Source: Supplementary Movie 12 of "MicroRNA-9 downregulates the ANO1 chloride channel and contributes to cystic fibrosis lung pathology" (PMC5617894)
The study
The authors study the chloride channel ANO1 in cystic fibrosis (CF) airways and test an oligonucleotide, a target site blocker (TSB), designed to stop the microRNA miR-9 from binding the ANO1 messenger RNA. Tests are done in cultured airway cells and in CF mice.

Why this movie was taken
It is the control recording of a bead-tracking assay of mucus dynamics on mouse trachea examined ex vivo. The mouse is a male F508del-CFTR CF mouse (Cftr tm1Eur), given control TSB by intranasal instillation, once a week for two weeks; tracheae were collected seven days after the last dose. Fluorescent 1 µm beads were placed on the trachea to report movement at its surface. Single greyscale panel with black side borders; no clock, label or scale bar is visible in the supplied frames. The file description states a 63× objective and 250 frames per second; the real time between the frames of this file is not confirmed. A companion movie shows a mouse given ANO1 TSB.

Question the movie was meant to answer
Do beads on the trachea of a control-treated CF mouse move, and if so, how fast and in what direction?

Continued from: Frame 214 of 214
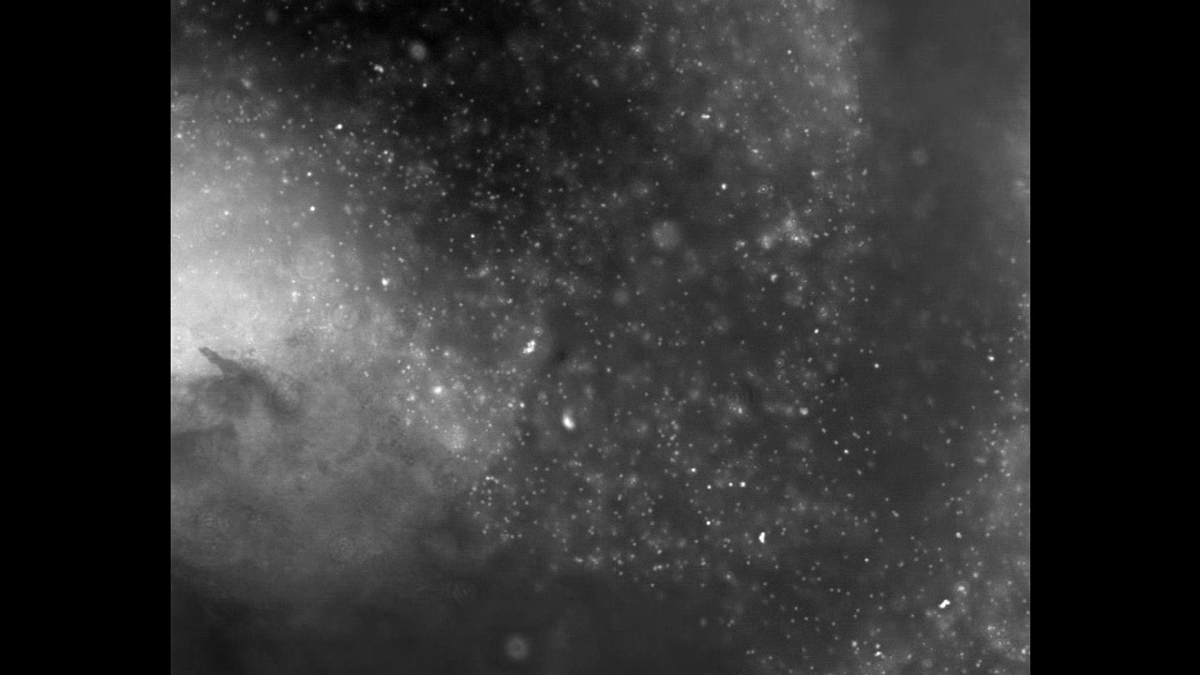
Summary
Ciliated airway cells normally sweep mucus over a surface hydrated by chloride and water secretion. In this trachea F508del-CFTR impairs that secretion, and miR-9 should remain free to restrain ANO1. The movie shows only the beads; chloride transport, cilia and mucus are not visible.

The bead-carrying layer moves unevenly. It advances to frame 20 and recoils by frame 25, then surges to about frame 56. Two sharp recoils (frames 56–58 and 62–63) and a drift to frame 73 follow. It advances again to frame 95, snaps back by frame 96, and then moves on with a stall around frames 135–147. Further recoils come at frames 153–154, 179–183 and 192–193. Net travel is fastest just before the recoils, in frames 46–56 and 82–95.

Clumps far apart finish with similar displacements, about five to six times the pair's initial spacing, whereas a clump near the fold and a far-margin bead stay essentially in place. Single beads wander relative to neighbours as in a viscous liquid, so they are probably not locked in a gel. Pulsed bulk liquid, or cilia acting through partly anchored mucus, could drive the flow; the movie does not separate them.

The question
The movie answers partly. Beads do move: comparing frames 1, 55, 119, 164 and 214, the main clumps progress away from the fold within one curved stream, straight across above the fold and then turning diagonally. Stationary material excludes stage drift, and the recoils make progress net rather than continuous.

Speed is firm only in relative terms: the leading clump covers about six initial pair spacings in 213 frame intervals. The stated 250 frames per second probably does not apply between the frames of this file. The companion trachea movie has a clock advancing about one second per new image and a 50 µm bar. If its scale holds here, the leading clump travels about 135 µm. If the bead wandering is passive diffusion in a liquid no thinner than water, each frame lasts roughly 0.2 s or more, giving a mean of a few µm/s at most. Healthy submerged mouse trachea moves particles at about 40–50 µm/s unstimulated (PMC2654158). This remains an estimate: active stirring would lengthen the wandering and raise the speed. The larynx end is unmarked, so correct clearance direction is unknown. One control recording cannot show whether ANO1 TSB changes transport.

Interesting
First, widely spaced clumps start, stall and recoil together, yet neighbouring single beads wander freely. That could mean liquid pulsing across the preparation, or liquid dragged by a cohesive mucus layer that stores strain. I am confident of both observations, not of the cause; the sharpest recoils may also span missing frames. Imaging cilia and beads together, then stopping cilia or loosening mucus with a reducing agent, would separate these.

Second, some defocused discs travel only about one-third to one-half as far as sharp clumps. Transport may vary with depth, with slower material nearer tissue or in a less-driven liquid layer. Confidence is moderate because focal depth and lateral position are confounded, and one disc that never moves could be dirt in the optics. Fast three-dimensional tracking with labelled mucus and cilia could test it.

Third, the paired clumps first draw together, then separate to nearly twice their initial spacing as their orientation changes. Local shear probably deforms the material between them; simple depth differences could contribute. I am confident of the separation, less so of its mechanics. Strain maps from dense bead tracking, alongside microrheology with a known frame time, could test this.

